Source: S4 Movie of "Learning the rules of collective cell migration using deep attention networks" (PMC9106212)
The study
The authors film cultured cell sheets, track every nucleus, and train deep attention networks on the tracks alone to ask which neighbours most influence how a given cell turns. They compare cell types, positions within a tissue, and tissue ages.

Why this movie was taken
It is representative raw data for the part of the study comparing MDCK-II (canine kidney epithelial) tissue at early and late times. Untreated cells were seeded in silicone microwells on collagen-IV-coated glass and formed a confluent layer. Grey is phase contrast at 4x. Red is an overlay of nuclei predicted from the phase image by a neural network, not a fluorescent stain, so red is only as reliable as that prediction. Single panel, no scale bar. Frames are 20 min apart; the printed clock runs from 0 to 3540 min (the Methods state 48 h, shorter than the clock). The exact position of this field in the tissue is not stated.

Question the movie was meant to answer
Do the packing and movement of cells in a confluent epithelium change over time, and if so how and when?

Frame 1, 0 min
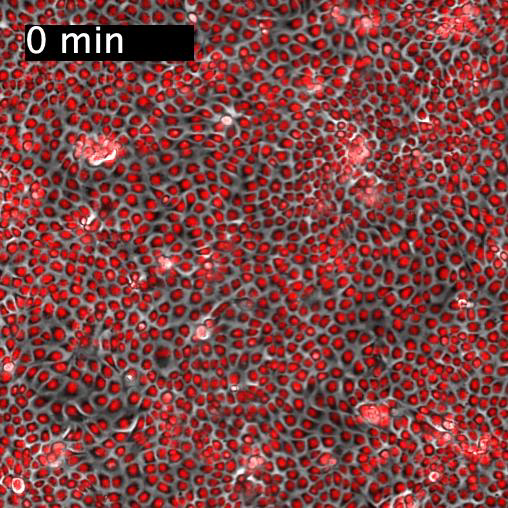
MDCK-II cells are canine kidney epithelial cells that build a single-layered sheet. E-cadherin junctions tie each cell to its neighbours, actomyosin tensions those contacts, and integrins grip the collagen IV beneath. In such sheets generally, each cell crawls by extending protrusions under its neighbours while being pulled and pushed through its junctions, so motion is collective. Division adds cells to a fixed area; in other MDCK cultures, crowding slows crawling, restrains the cell cycle and triggers extrusion of surplus cells. The experiment asks whether packing and movement shift as this tissue ages.

At the start the sheet is already confluent: cells meet along continuous polygonal borders, with no open gaps for cells to spread into. Density is uneven, though. Broad, flat cells with widely spaced predicted nuclei lie beside patches of small, tightly packed ones, and local nuclear density differs about threefold. Rounded, refractile bodies sit singly or in clumps on the layer; they could be mitotic, extruded or dead cells, or unattached cells left from seeding, and nuclear predictions there are least trustworthy. One small rosette of cells converging on a bright centre could be an extrusion or a cell rounding up to divide. Movement cannot be judged from one frame.

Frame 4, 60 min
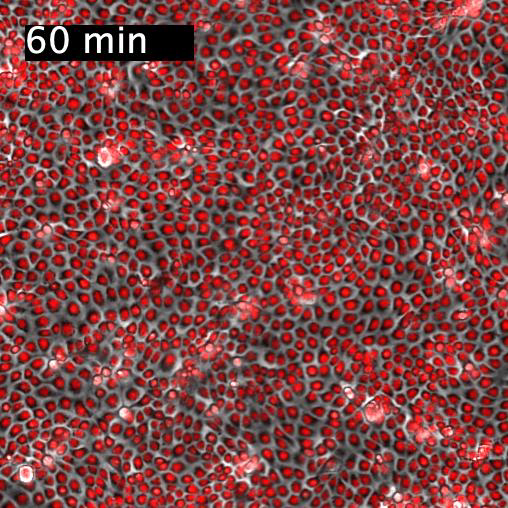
The confluent sheet is moving while it keeps its junctions closed. Cells travel at about 0.7 cell diameter per hour; neighbours within about four diameters share a heading, but the field as a whole barely drifts. Landmarks agree, moving about a diameter or less in different directions: the upper-left clump goes sideways, the ringed body near the lower-left corner rises, and a rounded body on the right sinks. This fits local, loosely coordinated flows rather than one stage shift.

The cells are also still proliferating. The bright cell at the centre of the small rosette is two adjacent bright bodies by 20 min, so it was most likely rounding up to divide rather than being extruded. To its left, another cell rounds by 20 min, becomes two-lobed at 40 min and is replaced by closely paired small nuclei at 60 min, probably a second division. Other rounded cells come and go within a frame or two, so some of these are probably mitoses too. Farther up and left, a smaller star of borders around a tiny bright fragment keeps its place for the whole hour, so any cell loss there is slow.

The upper-left clump contracts into a compact, refractile body, perhaps shed or dying cells pulling together. The number of predicted nuclei is unchanged and there is no slowing.

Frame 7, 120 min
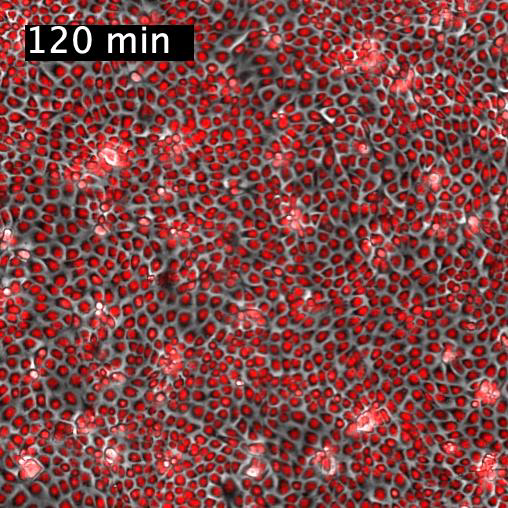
The sheet keeps rearranging without opening, and local flows now appear to crowd some cells while stretching others. Near the upper middle, a patch of cells flattens and spaces its predicted nuclei more widely from about 80 min, while a bright streak of cells just to its right draws into a dense cluster by 100 min. Neighbours pulling through shared junctions could couple the two, though a local focus difference might exaggerate the flat patch.

Cells go on dividing. In the right half, an isolated cell is round and refractile at 100 min; by 120 min two small bright bodies lie side by side in its place, with neighbouring borders drawn toward them. On the left, below mid-height, another rounded cell splits into a bright pair in the same 20 min. Rounding followed by a pair is what mitosis and cytokinesis look like in an attached epithelium, and it argues against extrusion at either site.

Most other landmarks still shift only about a cell diameter, and cells travel at about 0.8 diameter per hour. The upper-left body is less compact, so its contraction has at least partly reversed, which weakens my "pulling together" reading. I see no sheet-wide slowing or density change.

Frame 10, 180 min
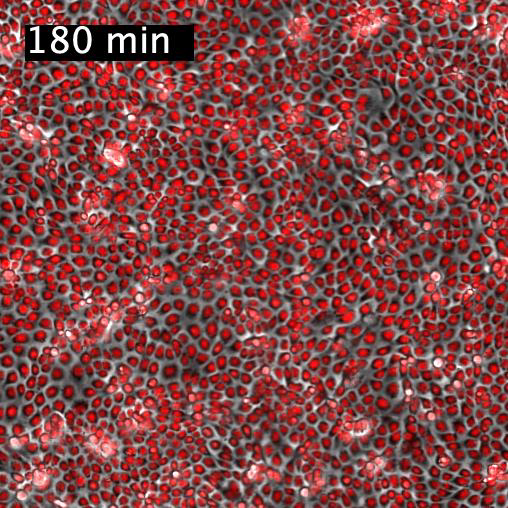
The sheet is redistributing crowding from place to place, with overall density changing by only about 3%. Below the persistent upper-left body, a short column of bright cells bunches by 140 min and swells into two bright clumps at 160 min. By 180 min it breaks up into separate, partly elongated nuclei. The earlier flat patch near the upper middle has filled with ordinary polygons, while another opens to its right by 160 min. The upper-right cluster loosens too, and a crowded, refractile chain forms at lower left beside broad cells. Cells probably pull and compress one another through closed junctions, with turnover adding to the crowding, though focus shifts could exaggerate the bright clumps.

Division continues: right of the centre, a rounded bright cell at 140 min is a pair of small bright bodies at 160 min. Several other isolated rounded cells stand out in the right half at 180 min; they could be mitotic or departing.

The upper-left body is compact again, so its shape fluctuates. It and other large landmarks move about one cell diameter or less, and the cells keep travelling at about 0.7 diameter per hour.

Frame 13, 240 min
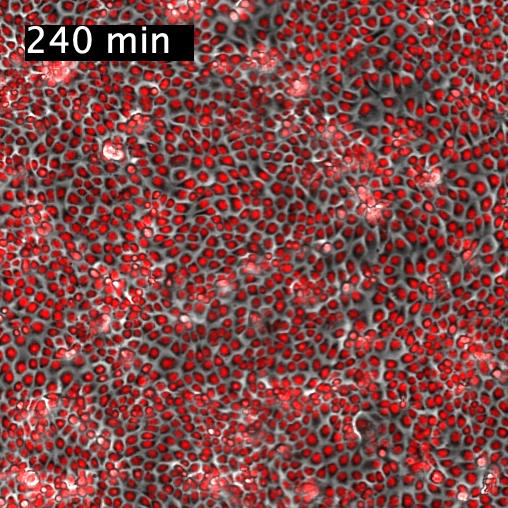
The sheet stays closed while crowded foci form and loosen beside stretched cells, and it is now becoming denser and slightly faster overall. Right of centre, a bright cluster holds nearly still to 200 min. By 220 min a similar one sits about two cell diameters higher, while a neighbouring cluster stays put. At 240 min it is a dense rosette, with elongated, widely spaced cells below it, some pointing toward it. If it is one cluster, neighbours were probably drawn along through cadherin junctions; a new cluster forming there is possible.

The upper-right flat patch widens and persists, so it is unlikely to be a one-frame focus artefact. The lower-left chain bunches at 200 min and then loosens. A column of rounded cells at right compacts by 220 min and leaves small, slender nuclei by 240 min; division and crowding both fit.

Predicted nuclei rise by about 6% in this hour, and cells speed up to about 0.8 diameter per hour. The layer is spreading slightly outward across the field at the same time, so inflow cannot supply the extra cells; division outpacing loss is the likely source.

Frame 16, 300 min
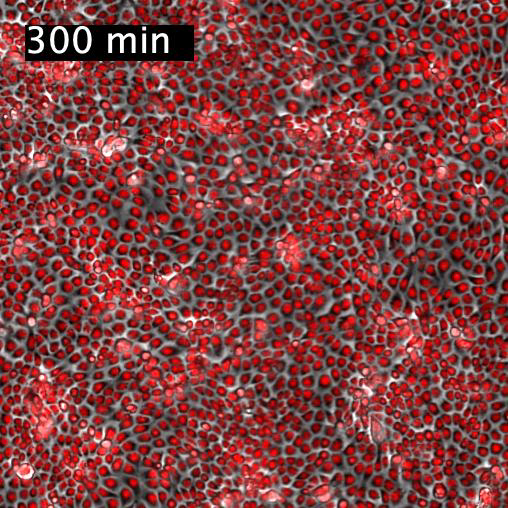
The sheet remains closed and keeps trading stretched patches for crowded ones, within about an hour, while its total cell number climbs. The rosette right of centre holds together until 280 min, moving about a cell diameter or two, then loosens by 300 min. Much of the stretched zone below it refills with ordinary polygons, though some elongated cells remain to its right. Meanwhile a compact clump forms left of the old rosette between 280 and 300 min. The upper-right flat patch proves temporary, shrinking above a crowded ridge that brightens from 260 min, while broad, spaced cells appear below the upper-left body by 300 min.

These paired changes fit actomyosin pulling transmitted through junctions, with cells converging in one place as they draw apart in the next.

Below the old rosette, a bright star-shaped junction cluster at 260 min becomes a refractile group by 280 min and is partly dispersed at 300 min. Extrusion is possible but unproven.

Predicted nuclei rise another 6% in the hour, about 16% since 120 min, although the layer is spreading slightly outward; division must be outrunning loss. Cells now travel about one diameter per hour, and a common drift toward the right side of the field is emerging.

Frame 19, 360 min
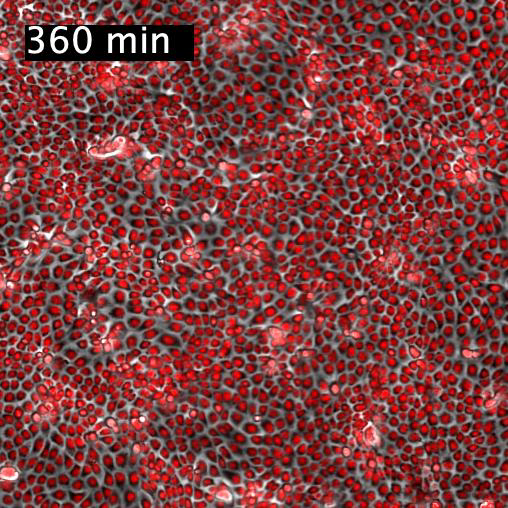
The sheet keeps redistributing crowding through its connected cells, and some foci form or disperse within 20 min. The compact clump left of the old rosette loosens by 320 min, while a separate cluster gathers to its right, lasts to 340 min and starts to loosen. A single moving clump is unlikely, since that would mean crossing several cell diameters in one frame. Below the upper-left body, the stretched patch refills with polygons by 360 min as broad cells appear in the upper middle. Inward crawling probably causes the refill, though focus shifts may exaggerate it.

The lower-left ringed body and a lower-central body drift about a cell diameter apart in opposite directions, while the upper-left body elongates in place. Yet these bodies miss a larger pattern: about half of the cells' motion is now shared, carrying the layer toward the right at roughly half a diameter per hour, past the upper-left body, which stays put.

In a formerly crowded left-side area, a dark spot appears beside a bright rounded cell at 340 min, with small bright fragments there by 360 min. A dying or extruded cell is plausible; a small breach is not excluded. Predicted nuclei rise a further 4%, so proliferation still outpaces loss; speed holds near one diameter per hour.

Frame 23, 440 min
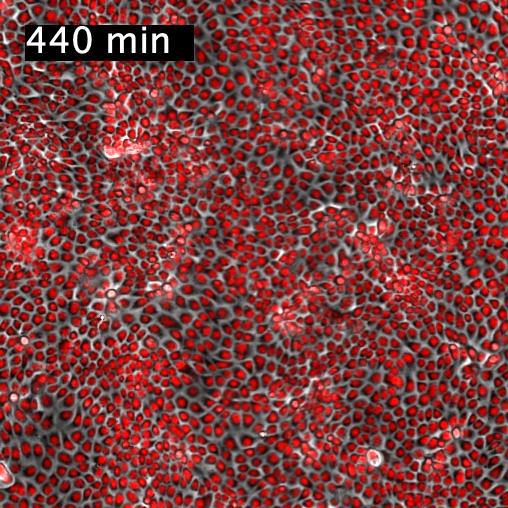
The sheet keeps shuttling cells between stretched and crowded areas, and here the stretching briefly becomes severe. Near the lower-left corner, cells lengthen around a narrow dark slit that appears at 380 min, is still there at 400 min and is gone by 420 min, leaving broad cells in its place. Tension probably overstretched or briefly parted neighbours, which then spread back and resealed; phase contrast alone cannot distinguish a true gap from very thin cells. The crowded group above it loosens by 420 min as cells to its right pack tightly, consistent with redistribution.

The suspected death site looks covered by polygonal cells by 380 min. Similar small bright fragments persist nearby to 440 min, favouring a dying or extruded cell over a lasting breach.

The upper-middle flat patch refills by 440 min, while another opens right of centre beside a compact bright cluster. The lower-right refractile body moves one to two cell diameters, but the upper-left one barely shifts. It is the exception: the cells stream past it toward the right at about one diameter per hour. Predicted nuclei are now about a quarter more numerous than at 0 min, despite net outward spreading, so division has clearly outpaced loss so far.

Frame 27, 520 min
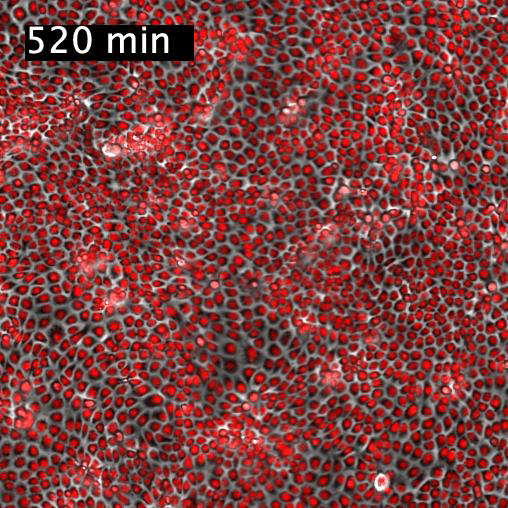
The sheet stays closed and again stretches one neighbourhood while packing another, this time with a longer-lived flat patch. Just below the centre, cells spread into a zone of broad polygons with widely spaced predicted nuclei, clear from 460 min and still present at 520 min. Cells there draw apart until about 500 min, because those on the far side run ahead toward the right; the patch stops widening once that mismatch in speed disappears. The crowded group above and to its right disperses by 480 min. Crowded cells on its left brighten at 480 min and loosen, then a dense focus gathers below it at 500 min and is already loosening at 520 min.

Broad cells near the lower-left corner give way to ordinary polygons, while another stretched zone opens at right by 500 min. The lower-right refractile body drifts by nearly two cell diameters while the upper-left one barely moves. Two rounded cells below the central patch at 520 min could be mitotic or departing.

The rise in cell number has stopped. The layer now spreads outward across the field by about 7% of its area per hour, mostly toward the right, so export has probably caught up with division. A pull from a free tissue edge beyond the field would fit, but no edge is visible.

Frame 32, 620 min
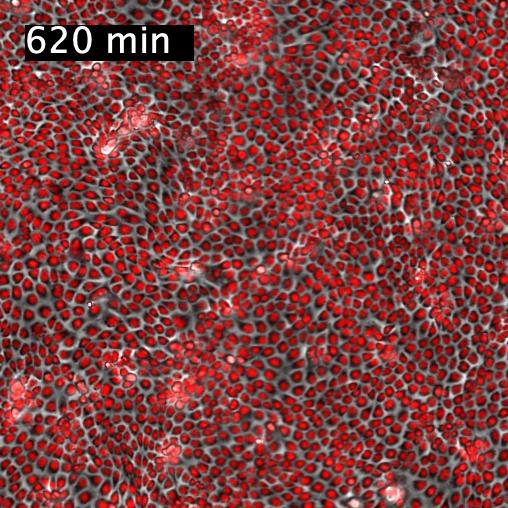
The sheet stays closed and goes on exchanging stretched for crowded neighbourhoods, and its longest-lived stretched patch is now closing. The broad cells just below the centre persist to 600 min and are smaller polygons by 620 min, though some remain large. Along their left flank, a band of small, tightly packed cells develops by 560 min and condenses into a dense focus at 600 to 620 min. Cells converge on the patch at up to about 20% of its area per hour while its own forward motion stalls, so inflow from behind closes it; contraction by its own cells could help.

Crowded cells at far upper left loosen by 580 min, while cells below the persistent upper-left body stretch. A rosette at right packs tightly by 600 min and loosens by 620 min. At upper right, a darkened, disordered group at 620 min could be departing cells or a focus change.

Large refractile bodies move about one cell diameter or less, but they under-report the layer, whose cells cover almost two diameters in these 100 min. That is the fastest motion so far. Outward spreading of 7 to 8% per hour now slightly exceeds net cell production, and predicted nuclei fall by about 2%.

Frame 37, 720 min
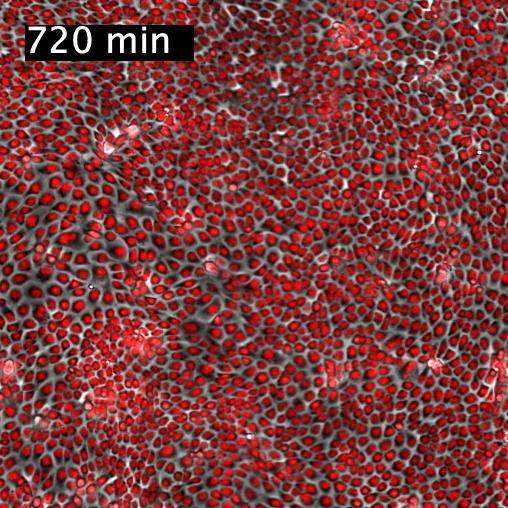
The sheet stays closed, but crowding and stretching now organise into neighbouring zones much larger than single rosettes. At lower left, the dense focus seen at 620 min loosens by 640 min. Small cells nevertheless gather across a broad area that is clear by 680 min and still densely packed at 720 min, with bright foci shifting inside it. Over the same period, cells above it spread into a wide zone of large polygons. Both groups move the same way, upward from the lower edge, but at different speeds: the leading cells keep going while those behind slow to about a third of their pace. Cells therefore pile up behind the slow region, at 15 to 20% per hour at first, while the zone ahead is drawn out. The crowd is fed from behind, not by cells leaving the stretched zone.

Between the centre and this crowded area, a dark pit around a nucleus at 680 min shrinks and is covered by broad cells at 720 min.

The disordered upper-right group looks polygonal by 640 min, making lasting damage unlikely. The upper-left body loses part of its mass but stays anchored, while the lower-right one drifts nearly two cell diameters. The layer still streams rightward and outward at about one diameter per hour, and predicted nuclei fall by about 3%.

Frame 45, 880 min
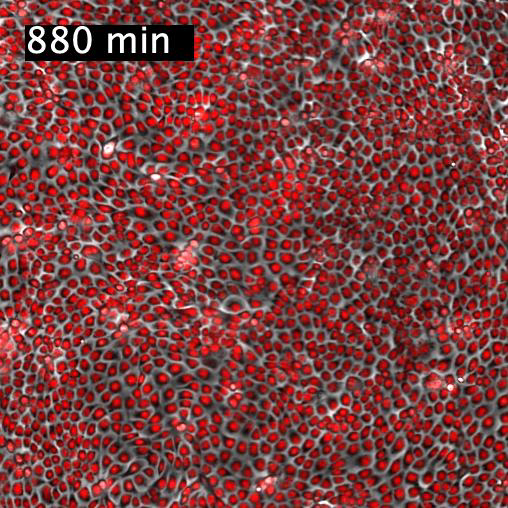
The sheet has exchanged its large crowded and stretched zones without opening. The densely packed cells at lower left loosen from 740 min and are ordinary polygons by about 800 min. By 860 to 880 min much of that area holds broad cells with widely spaced predicted nuclei, while the stretched zone above fills with smaller cells. Flow makes the swap: the lower-left cells draw apart at 20 to 35% per hour while those above converge at up to about 30% per hour until roughly 800 min. The cells never turn back. Both groups keep moving upward, with the formerly stalled ones speeding up again behind slowing leaders, so this is a jam clearing forward rather than elastic recoil.

Crowding persists along the lower-left margin and builds at upper right. Between the two zones, cells elongate along a bright seam from 780 min, probably where flows shear or compress them. Dark patches recur near the earlier pit, and an arched border surrounds a nucleus nearby at 880 min; thinning, folding or fluid lifting the layer are all possible.

The upper-left body remains anchored; the lower-right one drifts one to two cell diameters. Cells still travel about one diameter per hour, but outward spreading exceeds net cell production, so predicted nuclei fall by about 5%.

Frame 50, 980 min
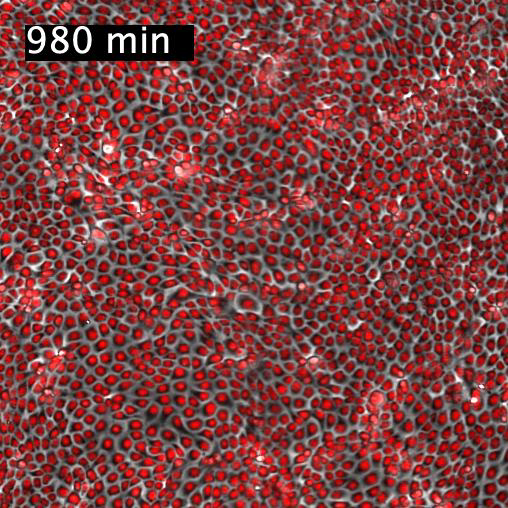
The sheet stays closed and again packs cells where it had been stretched, this time around the anchored upper-left body. Broad cells there begin to give way to small, bright ones beside it by 920 min, and crowded patches surround it by 980 min. Meanwhile, the crowded cells nearer the left edge and the rosette right of them loosen into ordinary polygons by about 940 min. Cells arriving from below and left converge around the body, modestly, at up to about 10% per hour, so inflow contributes; division could add cells, and whether the immobile body itself holds them up is a guess. The lower-left zone stays broad, so the earlier swap has not simply swung back.

The arched border becomes a closed ring around one predicted nucleus by 900 min and persists to 980 min, drifting about a cell diameter. Such stability makes brief thinning less likely; a large single cell, one cell enclosed by another or a small fluid-filled dome could each fit.

The lower-right bodies drift about two cell diameters. The layer as a whole streams rightward at about one diameter per hour. Predicted nuclei hold steady, about 9% below their peak at around 500 min, so division and outward export are balanced for now.

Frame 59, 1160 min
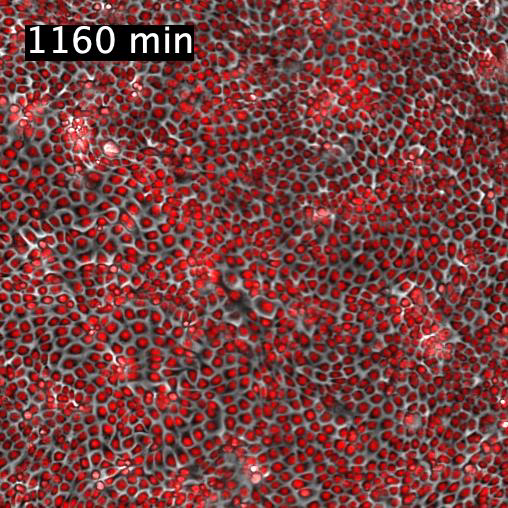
The sheet goes on concentrating crowding into compact foci while nearby cells spread. The small cells around the anchored upper-left body condense into a bright cluster beside it by 1040 min. A focus is still there at 1160 min, after some reshaping, while cells just below become broad polygons. Cells converge there at about 15% per hour near 1000 to 1040 min and draw apart at about 30% per hour after 1120 min, so the stretching follows the crowding rather than accompanying it. Cells stream past the body throughout, and some shed above it may add brightness.

Near the centre, the ringed cell enlarges by 1040 min and stretches sideways by 1080 to 1120 min, still around one predicted nucleus. Nearly five hours of persistence favours an unusually large, spread cell over a multicellular dome, though enclosure is not excluded. A dark diagonal furrow beside it widens by 1160 min as small cells pack along its upper-left flank. Tension may be thinning or parting cells there, so I can no longer say firmly that the sheet is closed everywhere.

On the right, another crowded group persists from about 1100 min. Cells still travel just under one diameter per hour, mostly rightward. Predicted nuclei rise by about 6% as outward spreading weakens, so division is again outpacing export.

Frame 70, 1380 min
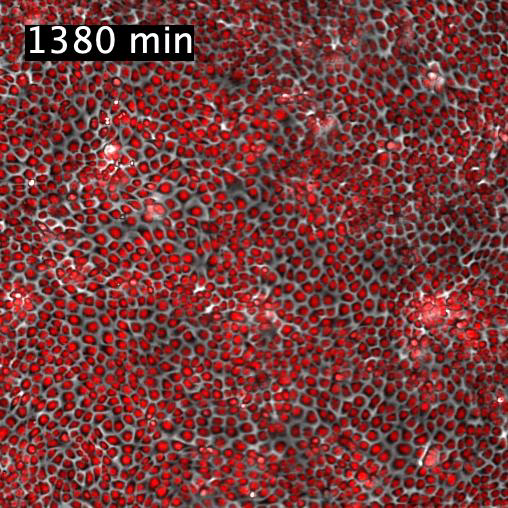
The sheet closes its central furrow and then packs cells over the same place, so any thinning or parting there was temporary. The furrow is lost among continuous borders by 1200 min. Small cells crowd across the area by 1240 to 1280 min, with bright foci at its edge, and much of the area loosens into ordinary polygons by 1340 to 1380 min. Cells converge on the site at nearly 20% per hour around 1240 min and draw apart at about 15% per hour from 1300 min, so inflow followed by renewed spreading explains the sequence better than division alone. The neighbouring ringed cell is recognisable to about 1240 min, then I lose it, so its identity stays open.

Cells below the anchored upper-left body stretch widely until about 1280 min, then smaller ones refill much of the patch. On the right, bright, slit-like borders persist through 1300 min before a dense cluster gathers there by 1380 min, perhaps compression buckling or piling up cells.

A star-shaped rosette at lower left at 1300 min is gone by 1340 min; extrusion is plausible. Cells still travel a little under one diameter per hour, with about two-thirds of that motion shared and rightward. Predicted nuclei rise another 6% as outward spreading continues to weaken.

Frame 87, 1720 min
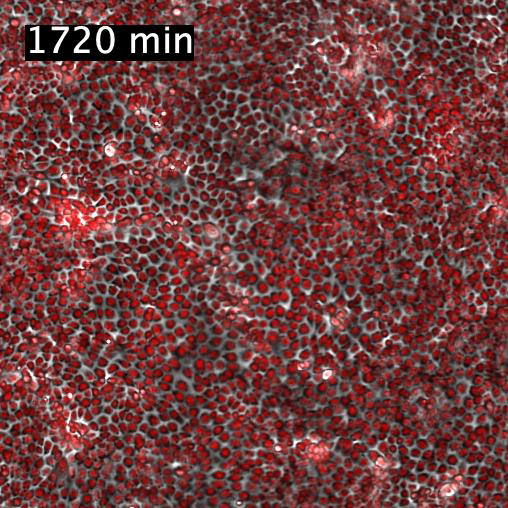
The sheet is packing more tightly almost everywhere, and its cells are beginning to slow. Broad polygons remain common at 1440 to 1500 min, shrink to scattered patches by 1600 min, and by 1720 min most cells are smaller and more alike. Predicted nuclei rise by about 15%, extending a rise under way since about 960 min; they also dim, but the phase borders independently show smaller cells. Outward spreading dies away by about 1560 min. New cells that had been carried out of the field are now retained, so division outpacing loss is the likely source, with slight net inflow by the end.

Travel falls from nearly one cell diameter per hour at 1380 to 1440 min to about 0.7 by 1720 min, mostly after 1500 min. In other large MDCK sheets, speed likewise falls as density rises (PMC7498264). The layer is not arrested: a refractile body near the upper-left one travels four to five cell diameters toward the centre, riding the remaining rightward stream, while the upper-left body stays anchored. The right-hand cluster reshapes and disperses by about 1600 to 1660 min, and a dense focus gathers near the left edge by 1720 min.

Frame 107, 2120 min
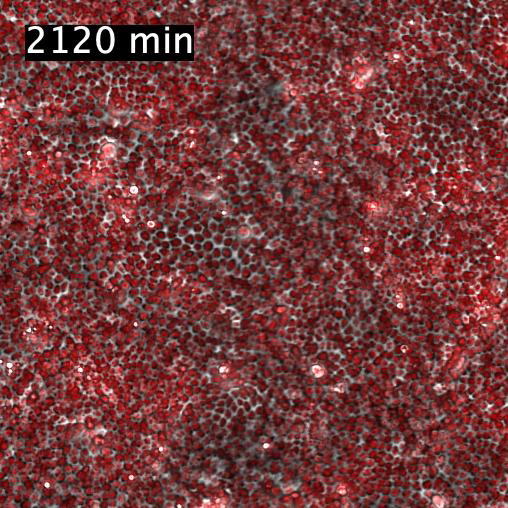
The sheet continues to pack more tightly while its movement collapses. Most cells at 2120 min are visibly smaller than at 1720 min, and predicted nuclei rise by about 15%. The broad-polygon zones shrink to a few islands, mainly left of the centre and at lower middle. The flow has changed sign: the layer now converges across the field by about 1.6% per hour, enough to supply much of the extra density, so inflow and compression matter here as well as division. Many areas lose crisp borders, so cells may be growing taller or overlapping in places, and predicted nuclei there deserve less trust.

Travel halves, from about 0.65 cell diameter per hour to about 0.3, so the sheet is clearly slowing. Rearrangement persists locally: the left-hand focus moves about four cell diameters inward, condenses into an elongated clump by about 1960 min, and has broken up by 2060 min. Several small refractile bodies are left there and keep their places to 2120 min; mitotic cells would have divided within a frame or two, so these are more likely extruded or dead cells. The upper-left body stays anchored yet turns paler and broader from 1980 min, perhaps as dead material swells or disintegrates.

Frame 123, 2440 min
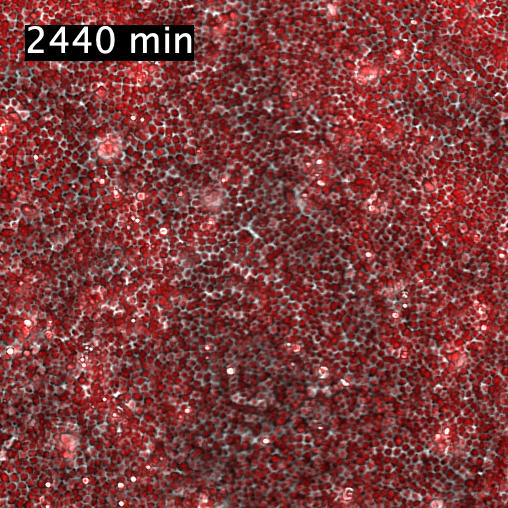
The sheet finishes filling in its loosest areas and approaches a standstill. The lower-middle island of broad polygons is largely lost by 2180 min and the one left of the centre by about 2220 min. By 2440 min small polygons cover nearly the whole field, so packing is more uniform as well as tighter. Predicted nuclei rise by roughly 10%, less certainly now that they are dim. Net inflow has almost ceased, so continued proliferation is the likely source.

Travel drops from about 0.3 cell diameter per hour to about 0.13. The common rightward stream disappears, and cells more than about five diameters apart no longer move together. The layer's own borders show this, so it does not rest on the refractile bodies, several of which shift only one or two of the now smaller diameters in over five hours. The fall is steep: since about 1560 min speed has dropped more than five-fold while density rose by roughly 40%. That resembles the dense, slow state described in large MDCK sheets (PMC7498264).

Cells still rearrange locally: sharply outlined polygons open at left by 2280 min and are lost by 2340 min, while a bright forked seam near the centre by 2440 min may mark buckling or extrusion. The anchored upper-left body remains rounded and bright, weakening my disintegration reading.

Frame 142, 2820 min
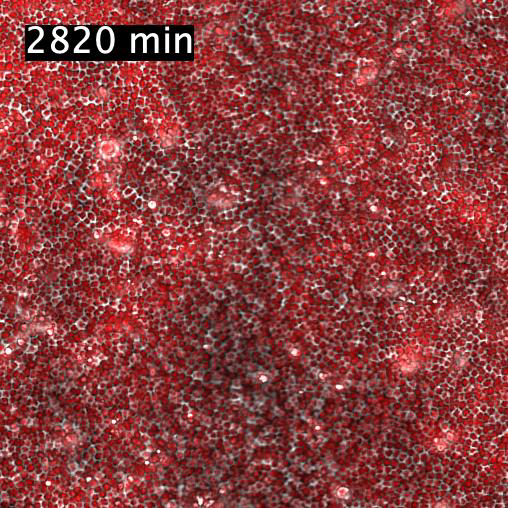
The sheet has become a dense, almost immobile epithelium in which crowded spots last rather than disperse. Most cells remain small polygons, only slightly tighter than at 2440 min; predicted nuclei rise by perhaps 8%, so the density gain may be levelling off as division slows or loss catches up. Inflow is negligible now.

A crowded patch gathers just below the anchored upper-left body by 2640 min and is still there at 2820 min. A compact focus right of the lower centre lasts from about 2560 min, and another emerges lower on the left by 2760 min. Earlier foci often loosened within 100 min, so these cells probably have less room to flow back and may be piling up locally.

The layer itself hardly travels: over about four hours a typical neighbourhood shifts only about a tenth of a cell diameter. One refractile body at lower middle nevertheless moves three to four diameters between 2640 and 2760 min, while the borders beneath it stay in place, so it is loose on top, and its motion says nothing about the sheet. The forked seam stays put until 2560 min and is lost by 2640 min, arguing against a lasting breach.

